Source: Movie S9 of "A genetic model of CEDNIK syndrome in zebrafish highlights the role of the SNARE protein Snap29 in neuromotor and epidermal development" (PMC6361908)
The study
The authors study zebrafish lacking Snap29, a membrane-fusion protein whose loss in humans causes the congenital syndrome CEDNIK. They use mutants and Morpholino-injected embryos (morphants) to ask what the protein does in development, including that of the neuromuscular system.

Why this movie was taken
It is the uninjected control in a spontaneous motility (twitching) assay, to be compared with separate movies of snap25, snap29 and bdnf morphants. It shows a population of 26 hpf (hours post fertilization) embryos, still inside their chorions, in a Petri dish under a stereomicroscope with a digital camera. The image is greyscale, a single field with many embryos, without a fluorescent marker. No touch stimulus is described for this assay. The methods say embryos were recorded for 1 minute; the frame interval and scale are not given, and no clock, scale bar or treatment label is visible in the two frames seen, so the treatment is taken from the file's caption and the supplementary list.

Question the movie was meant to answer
Do uninjected embryos move spontaneously within the chorion at this stage, and if so, how often does each one move per minute?

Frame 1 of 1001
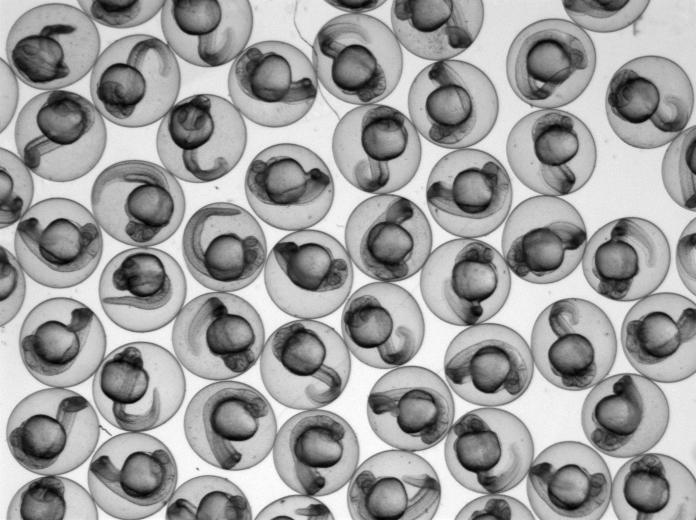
These are zebrafish embryos at about 26 hpf, each a free-moving body sealed in a fluid-filled chorion and fed by its own yolk. The large head with its developing eyes lies against the yolk, and the trunk and tail have extended away from it, with little obvious pigment, which fits the stated age.

From other work, spontaneous coiling at this age is generated within the spinal cord. Pacemaker-like interneurons, coupled by gap junctions, drive motor neurons on one side. Those neurons release acetylcholine onto the segmental muscle, and that flank shortens and bends the tail. Coiling peaks at around 19 hpf and then declines as chemical synapses join the circuit, so at 26 hpf I would expect brief, intermittent twitches. The final step, vesicle fusion at the neuromuscular junction, depends on SNARE proteins, which is why twitch rate is a useful readout for the snap25 and snap29 morphants. These uninjected siblings set the normal rate.

The embryos look intact and well formed, with no burst yolks or collapsed bodies. Many tails curve along the chorion wall or fold back, but a still frame cannot separate a resting posture in a tight shell from a contraction. Whether any embryo is twitching has to come from later frames.

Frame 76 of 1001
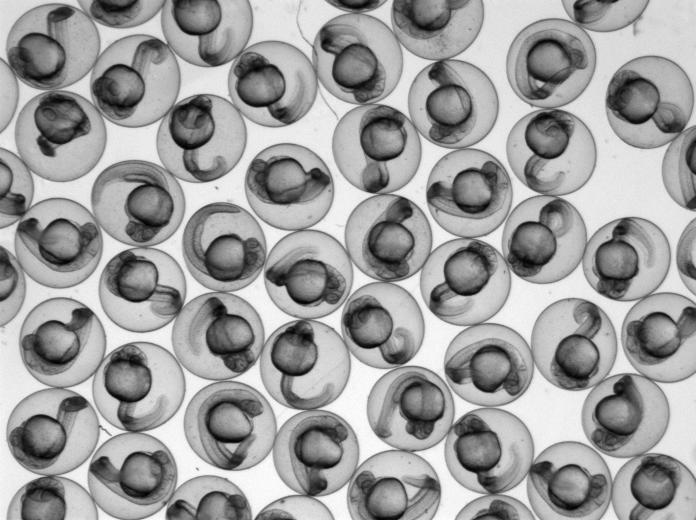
These uninjected embryos do twitch spontaneously: about 20 of the 54 in view, 15 of them lying wholly in the field, bend or reorient over this interval, while the rest stay still. A few, such as one at the upper left, are already finishing a bout at frame 1. Starts are mostly scattered, but five embryos near the centre and the top edge set off within about six frames around frame 40. The dish does not jolt then and several embryos touching them stay still, so chance overlap of independently firing spinal circuits seems likelier than a shared disturbance.

Each bout is brief beside the rest around it, some 10 to 20 frames. One embryo near the centre-right swings its trunk around the yolk, then settles with its tail folded the other way and holds that posture. So many of the curved tails in the first frame were resting postures. Near the left edge, an embryo whose tail had been extended now has it drawn tightly against the yolk, probably caught mid-contraction.

The lasting rotations probably arise because one-sided muscle shortening pushes the body against the chorion and surrounding fluid, leaving it turned when the muscle relaxes. Motor output to muscle therefore appears functional, but this interval is too short for a reliable rate per embryo.

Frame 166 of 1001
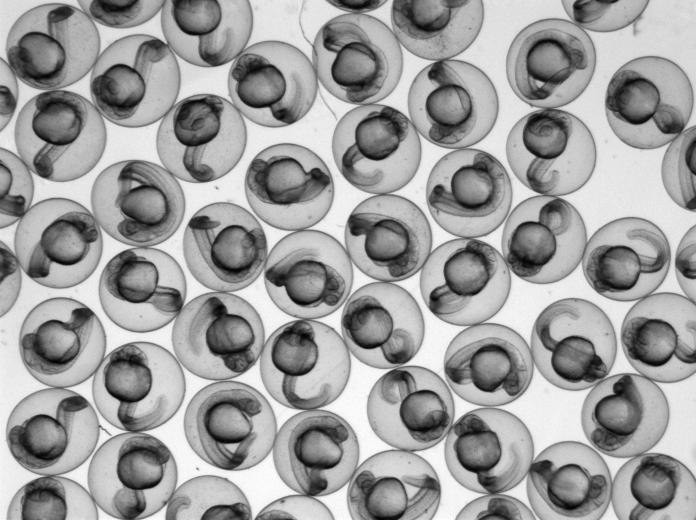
The embryos keep twitching independently, each bout a fast bend followed by relaxation and a long rest. The left-edge embryo whose tail was pulled against its yolk has re-extended it within 15 frames and then holds still, which supports the earlier reading of a mid-contraction. Its neighbour to the right then folds its tail tightly around the yolk, and by frame 106 has relaxed into a nearly stable pose. Below them, one embryo rolls around frame 106, and two adjacent embryos move near frame 151. That pairing could be chance or mechanical contact, but other touching neighbours stay still.

About 16 of the 42 embryos lying wholly in view moved in these 90 frames, and 14 of them began a new bout. If the movie spans the stated minute, that implies around four bouts per embryo per minute. The long pauses probably reflect intermittent spinal bursting, with the muscle relaxing once motor neurons stop releasing acetylcholine. Still embryos may simply be between bursts.

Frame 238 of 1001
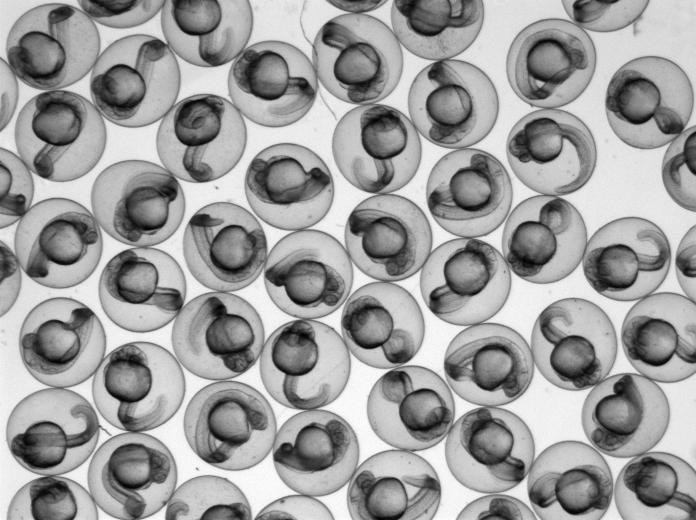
The spinal circuits keep firing in separate bouts, and activity is uneven across embryos. About 18 of the 42 embryos wholly in view bend or roll over these 72 frames, at staggered times, and 13 of them begin a new bout. An embryo near the lower left swings its tail out by frame 178 and then largely holds that pose. Others follow near frames 190, 202 and 226, while many neighbours stay motionless.

One embryo fires twice. Left of centre, it is still until frame 191, swings its tail across to a new side of the yolk by about 203, rests for some 16 frames, and from about 221 bends again, still moving at 238. In other work, double coils to alternate sides appear as glutamatergic inputs join the electrically coupled network (PMC4179717), but a full rest between these bends points rather to two separate bouts. If the recording spans one minute, that rest is about a second, so this embryo's motor neurons and muscle recover quickly enough to drive another bend. Within the second bout the tail makes several smaller shifts, which could be repeated motor bursts or recoil against the chorion.

The population pace, roughly four bouts per embryo per minute on that time base, therefore hides repeated firing in some embryos and silence in others.

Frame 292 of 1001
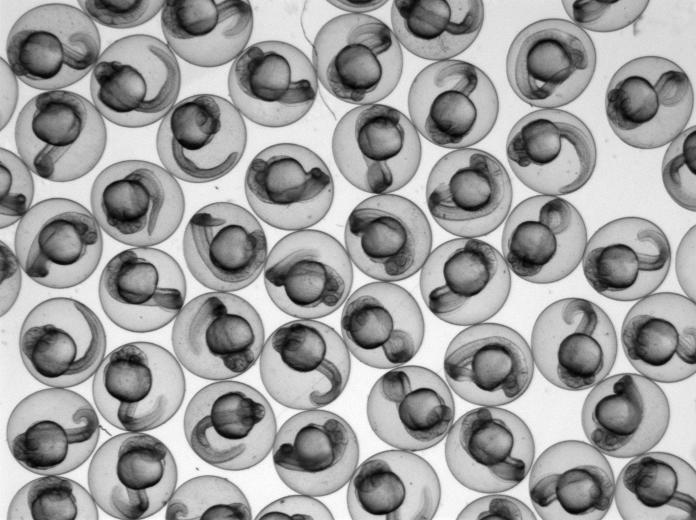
The spinal circuits keep firing at much the same pace: about 17 of the 42 embryos wholly in view bend or roll in these 54 frames, and 13 of them begin a new bout. If the recording spans one minute, that is five to six bouts per embryo per minute, too small a difference from earlier intervals to show a change in excitability. The starts do bunch, however: between frames 249 and 263 about nine embryos set off, scattered across the dish.

Some bouts contain several bends. An embryo in the upper left is still until frame 259 and by 263–269 has swept its tail beneath the yolk to one side. By 273 the tail has crossed to the other side, then curls in tightly, and it rests in a wide arc from 283. The tail's passage from one side to the other fits a double coil, with motor bursts on opposite flanks in turn, although the body rolls at the same time and this view cannot assign the flanks.

Three of the embryos that start together lie in the upper left, at about 257, 259 and 263, but one in contact with them stays still and others fire just as early far away, so their contractions are probably generated internally. Many embryos remain motionless, apparently between bouts.

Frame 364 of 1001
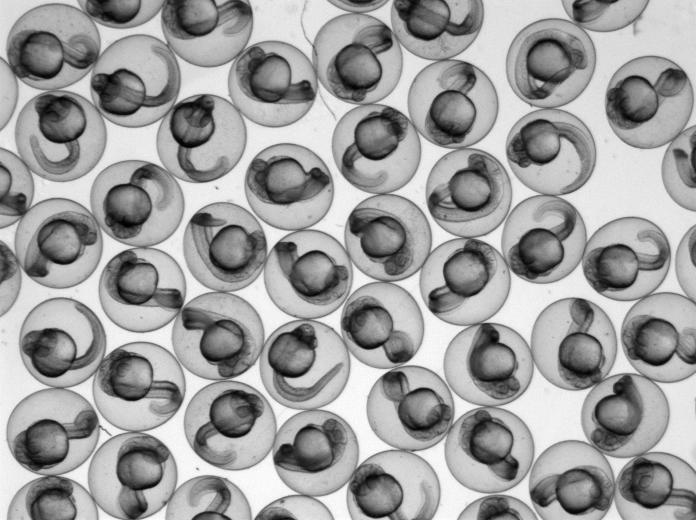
The spinal circuits keep firing in staggered bouts, with about 14 of the 42 embryos wholly in view changing posture in 72 frames and ten of them beginning a new bout. If the recording spans one minute, that is three to four bouts per embryo per minute, within the ordinary fluctuation of earlier intervals.

Three neighbouring embryos left of centre move in turn: the first rolls around frames 316–328, the second swings by 340, and the third sweeps its tail into a wide arc only by 364. Mechanical contact could link them, but the embryo touching the first two stays still throughout and the delays are long for a direct push, so independent firing remains likelier.

Right of centre, an embryo still until about 339 throws its tail over its yolk by 345 and relaxes by 349. It folds the tail down again at 353–357 and has uncurled by 361. Its neighbour below does much the same, with one bend at 341–345 and a second at 355–357. Two contractions separated by a partial relaxation fit paired motor bursts a fraction of a second apart if the movie spans one minute, and the muscle answers the second as readily as the first.

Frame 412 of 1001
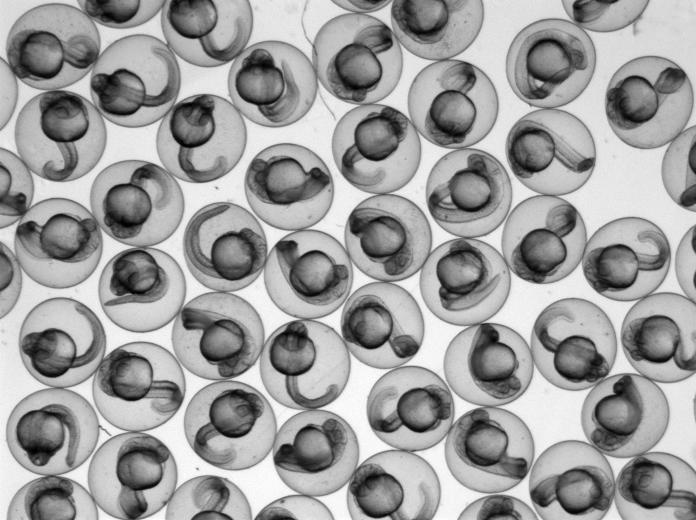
The embryos' spinal circuits keep producing separate, staggered bouts: about 17 of the 42 wholly in view change posture in 48 frames. Several are only finishing bouts begun before 364, so the 13 new starts are the fairer measure, roughly six per embryo per minute if the recording spans one minute. Counts this small fluctuate, so this is not good evidence for a change in excitability.

One embryo in the upper right is still until 372, curls tightly by 380, then has its tail extended from 388 onward, as expected of a strong contraction followed by relaxation. Left of centre, another lifts its tail by 380, folds it by 388 and settles into a wide arc from 396, which one strong coil and its relaxation could explain.

A nearby embryo, still through about 401, curls its tail up along one side of the yolk by 407 and has swung it to the other side by 411. That reversal within about four frames fits motor bursts on opposite flanks in quick succession, although the body rolls too, and the bout is unfinished. Several close neighbours stay motionless throughout, again favouring internally generated activity.

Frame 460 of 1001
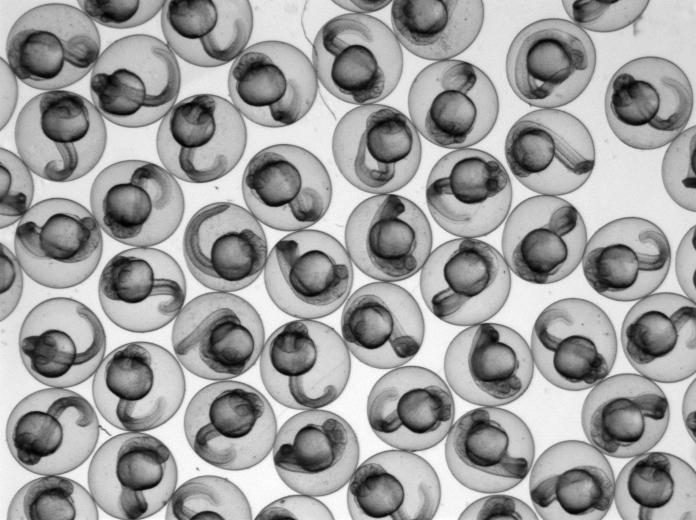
The spinal circuits keep firing at much the same pace: about 16 of the 42 embryos wholly in view change posture in 48 frames, close to the previous equal-length interval, and 11 of them begin a new bout. This gives no sign of rising or fading excitability. If the recording spans one minute, population activity is five to six bouts per embryo per minute.

One embryo right of the centre is still until about frame 433, rolls and brings its tail up along one side of the yolk by 439, has swept it beneath toward the other side by 443 and is at rest by about 451. The two large swings probably reflect successive motor bursts, perhaps on alternating flanks, though rolling of the body and recoil from the chorion could contribute. The bout would last roughly a second on the same assumption. Its quick end suggests prompt muscle relaxation, which in other work requires acetylcholinesterase to clear transmitter and the muscle to take calcium back up.

Two nearby embryos had already stopped by about 436, while others beside them never moved, so firing still looks independent.

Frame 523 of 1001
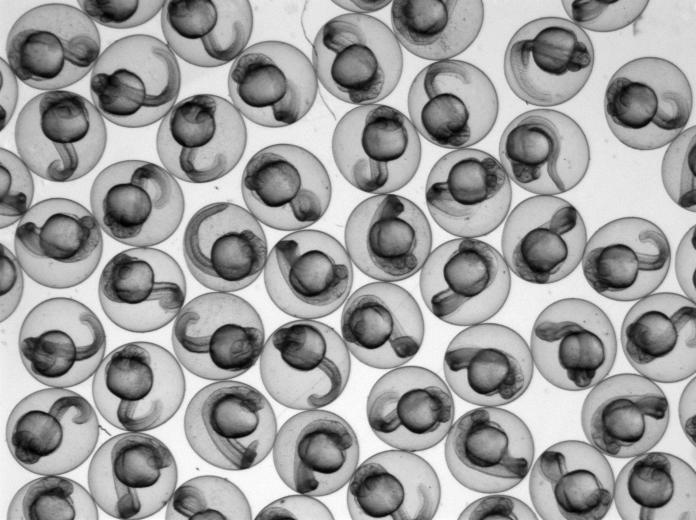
The spinal circuits keep firing in brief bouts, with about 15 of the several dozen embryos changing posture in 63 frames. Activity is unusually clustered, however. Left of centre, an embryo and the one touching it below are both moving by frame 471, and two adjoining embryos join by 481. All four are nearly settled by 502. This tight timing weakens my case for complete independence: one body striking its chorion could nudge a neighbour and trigger touch-sensitive neurons. Coincidence is still possible, as other embryos touching this group never move.

At frame 481 two of the four hold their tails in an S, then relax into simple C-curves. The S suggests opposite flanks bending at different levels along the trunk, probably from successive left and right motor bursts, although fluid drag on the tail could also produce it.

Elsewhere onsets stay scattered. Right of centre, two embryos still through 513 have moved by 523, so their bouts may be unfinished.

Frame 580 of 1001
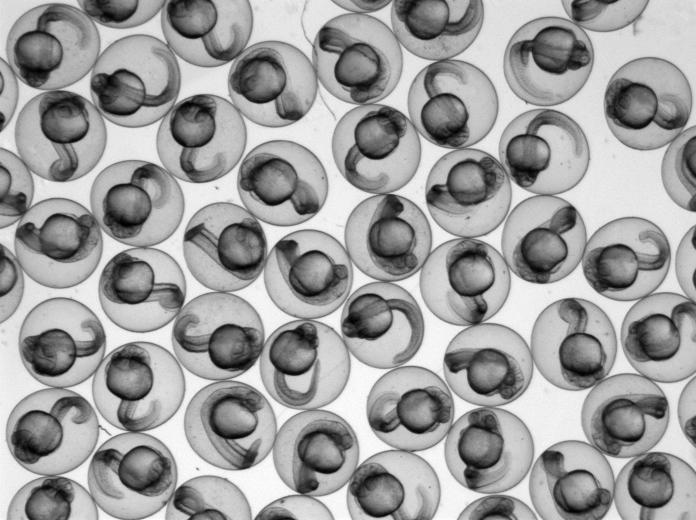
The spinal circuits keep firing at a similar pace: about 14 of the several dozen embryos bend or roll in 57 frames, roughly five bouts per embryo per minute if the recording spans one minute.

Near the centre, an embryo still through frame 533 wraps its trunk tightly around the yolk by 542, has its tail out in a wide arc by 551, then holds that pose. This probably reflects strong one-sided contraction followed by prompt relaxation. Its neighbour on the right curls at the same sampled point, but two embryos close beside the pair never move and another touching neighbour changes posture only by 580. Contact therefore does not reliably trigger firing, which weakens the mechanical explanation I raised for the last cluster.

In the upper left, an embryo folds its tail around the yolk at 571 and is nearly back in its original posture by 580. Such reversible twitches leave little lasting rotation, so counts of changed posture probably underestimate true bout frequency.

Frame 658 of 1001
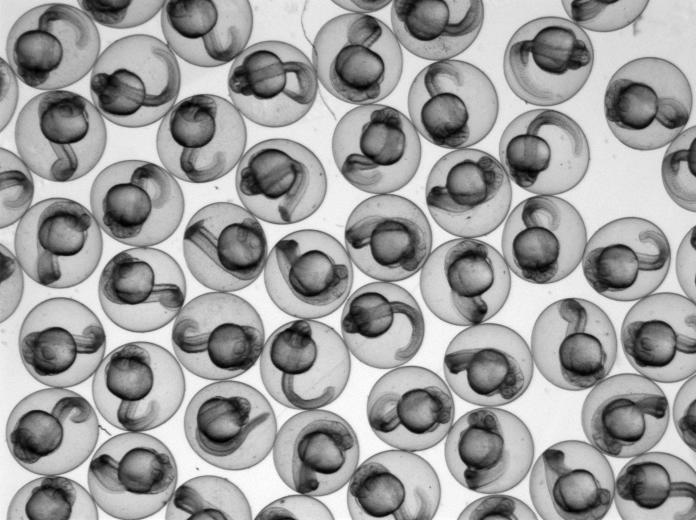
The spinal circuits keep producing brief bouts at an uneven tempo: about 18 of the 54 embryos in view, 12 of them wholly in the field, bend or roll in 78 frames. Starts are thin at first and commonest from about 641 onward. If the recording spans one minute, that is only about three new bouts per embryo per minute, the quietest stretch so far, though within what chance fluctuation could give.

Right of centre, an embryo still through 619 curls around its yolk by 632, then by 645 has rolled with its tail arched clear, a pose it largely keeps, as expected of contraction and prompt relaxation.

Near the centre, three close neighbours, two of them in contact, are still through 645 and have all changed posture by 658. This clustering keeps mechanical nudging possible. However, an embryo touching the contacting pair stays still, while a distant one lower left moves in the same window, so coincident independent firing remains plausible. These late bouts may be unfinished.

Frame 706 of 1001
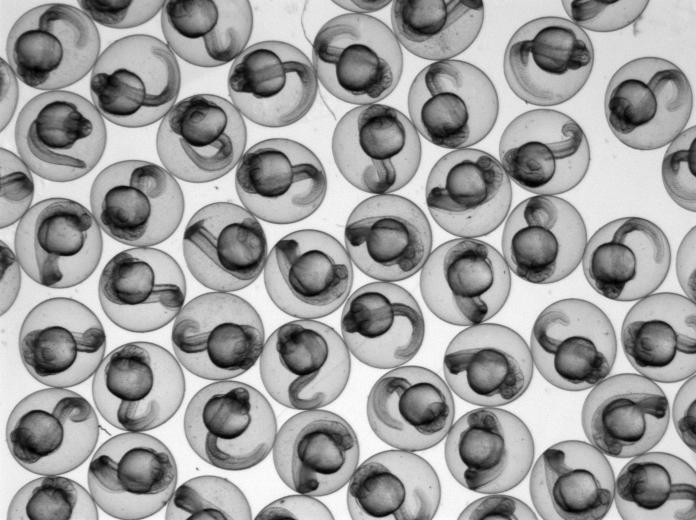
The spinal circuits keep firing in brief, staggered bouts: about 16 of the several dozen embryos move in 48 frames, similar to the earlier equal-length intervals. A few are finishing bouts already under way at 658. One in the lower left, for example, sweeps its tail beneath the yolk by 666 and then largely settles, so the late cluster did include unfinished movements.

Right of centre, an embryo still through 666 coils tightly at 674, has rolled with its tail extended by 682, then holds that pose. This fits strong one-sided contraction followed by prompt relaxation. Others on that side reorient by 674 and 690, but two close neighbours among them stay still, again favouring internally generated firing.

In the left half, an embryo wraps its tail around the yolk at 674 and is nearly back in its original posture by 682. Relaxation can evidently restore the resting pose without lasting rotation, so comparing only widely spaced frames would miss this twitch.

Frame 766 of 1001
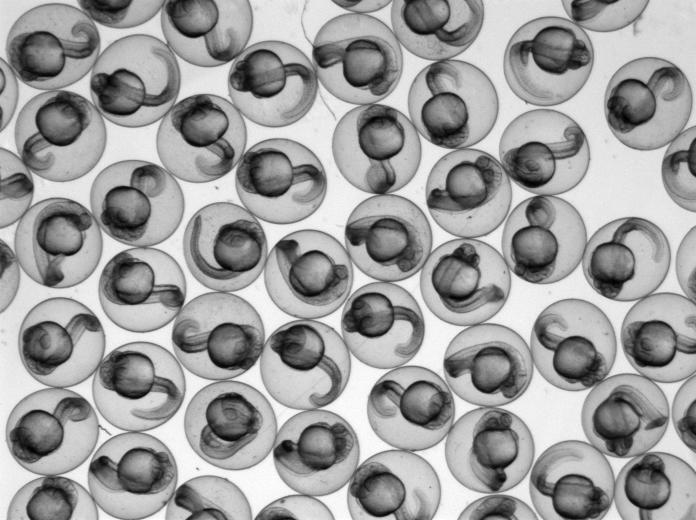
The spinal circuits keep firing in brief, scattered bouts: about 18 of the 42 embryos wholly in view change posture in 60 frames, and 13 begin a new bout, close to five per embryo per minute if the recording spans one minute, so excitability looks steady.

In the lower left, an embryo still through about frame 737 coils tightly around its yolk by 743–745, has uncurled by 755–757 and coils again at 759–763, relaxing only partly by 766. One embryo's muscle can therefore contract, relax and contract again within about 25 frames. Its motor neurons probably fired twice in close succession, with enough transmitter release to drive both bends. The tail swings to the same side of the yolk both times while the body barely turns, so repeated firing on one flank fits better here than left-right alternation.

An adjacent embryo begins rolling at 756, yet another close neighbour of both never moves. Near the lower right edge, two neighbours reorient by 756 and one above them by 766, so mechanical nudging cannot be excluded there, and that last bout may be unfinished.

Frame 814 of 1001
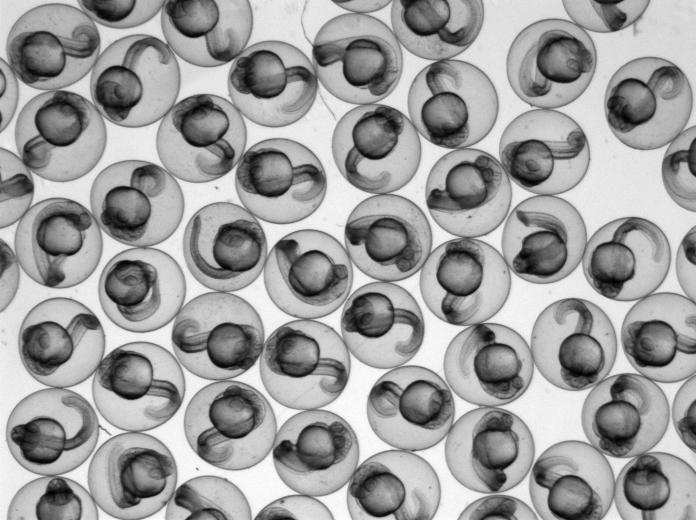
The spinal circuits keep firing in brief, staggered bouts: about 17 of the several dozen embryos move in 48 frames, close to earlier intervals of this length, so the control rate shows no fatigue or drift. The lower-left embryo that coiled twice has uncurled by frame 774 and then stays quiet, so its paired contractions ended promptly and its muscle relaxed fully.

Right of centre, an embryo still through 782 curls around its yolk by 790, has its tail in an open arc by 798, and largely keeps that pose. Near the centre, another follows the same sequence from 774 to 790. Both fit a motor burst followed by quick relaxation.

Several embryos first move at 806 or 814, but they are spread across the dish, with still embryos between them. Local nudging cannot explain that scatter; coincident independent firing probably can, although a faint shared vibration is not excluded. Some of these late bouts may be unfinished.

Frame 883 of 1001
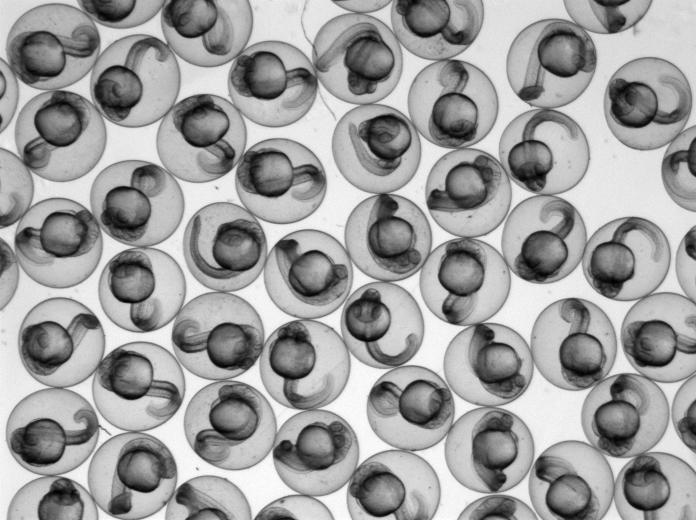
The spinal circuits keep driving brief bouts at a steady pace: about 15 of the several dozen embryos move in 69 frames, or at least four per embryo per minute if the recording spans one minute. Some were already active at 814. Right of centre, one folded embryo has opened its tail by 825 and then holds still, as expected once motor bursting stops and the muscle relaxes.

The best test of nudging so far is an upper-centre embryo that stays motionless while five close neighbours move around it, from 825 to 883. One of these starts turning at 837, has its tail in a wide arc by 849 and then rests. Neighbours' movements evidently do not suffice to trigger this embryo, although it could simply be insensitive or between bursts.

Near the centre, two neighbours move almost together, one turning slightly by 849 and both strongly by 860, so local coupling remains possible. An embryo coiled at 883 may be mid-contraction.

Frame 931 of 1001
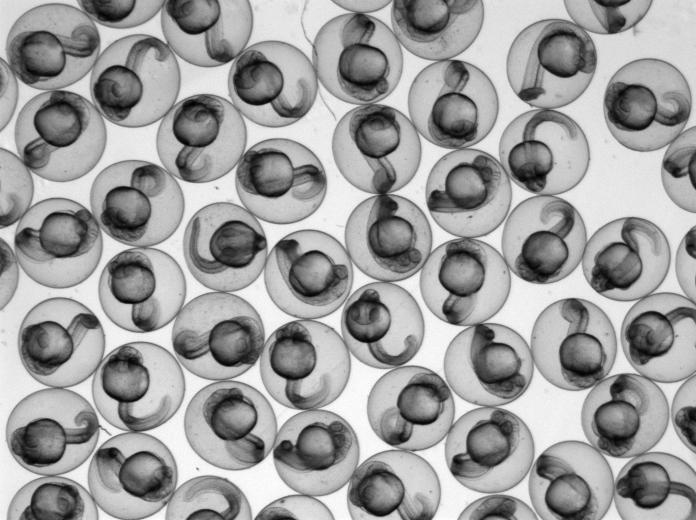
The spinal circuits produce the busiest moment of the recording so far: about 17 of the 42 embryos wholly in view move in 48 frames, and nine embryos start within some 15 frames, from about 895 to 909. They are spread from the upper left to the right and lower edges with still embryos between them, and the dish does not jolt, so coincident independent bursts are likelier than a shared trigger. The embryo coiled at 883 has its tail extended by 891 and then largely holds that pose, which supports mid-contraction followed by prompt relaxation.

In the lower left, one embryo sweeps its tail to the other side of its yolk by 891–899. Nearby, a second rolls from 899 and a third unfolds its tail into a wide arc at 907–915. A fourth folds its tail around 905 and is back near its resting pose by 915. Local nudging could contribute, but two close neighbours stay still throughout, so independent bursts remain plausible.

Near the lower edge, another embryo throws its tail upward at 915 and has nearly recovered its posture by 931, again leaving little lasting rotation. Two embryos that begin to move by about 929–931 may be starting bouts.

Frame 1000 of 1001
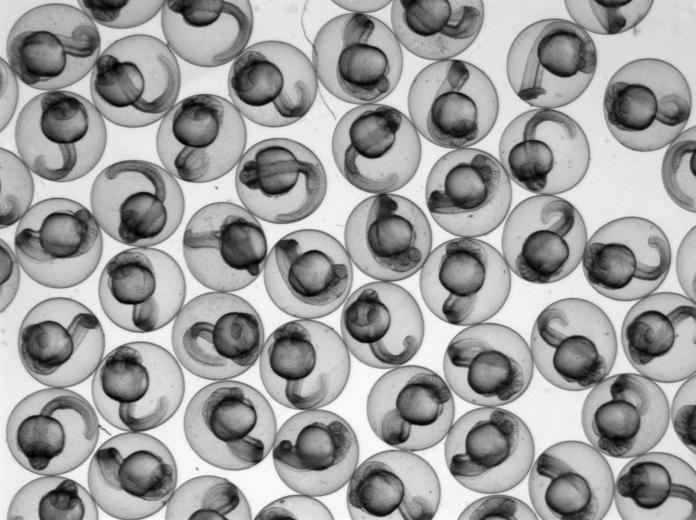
The spinal circuits are still firing brief, staggered bouts as the recording ends: about 19 of the 54 embryos in view change posture in 69 frames, in line with earlier intervals, so the control activity shows no sustained decline.

In the upper left, an embryo uncurls its tail into a wide arc between frames 943 and 954, then holds that pose to 1000, consistent with a short motor burst followed by a long rest. Another nearby is still through about 971, bends around its yolk by 977 and has its tail extended by 989. An embryo among them never moves while several neighbours do, again showing that nearby movement does not reliably trigger firing.

In the lower left, an embryo curls its tail around the yolk by 989–991 as its body turns, then opens it into a wide arc on the same side by 999, as one contraction and its relaxation would give. Others that start near 987–991 may be unfinished.

These uninjected embryos clearly twitch spontaneously, so motor output reaches working muscle. Over the recording each of the 42 embryos wholly in view starts between two and nine bouts, about 4.5 on average, which is a rate per minute if the movie spans one minute.

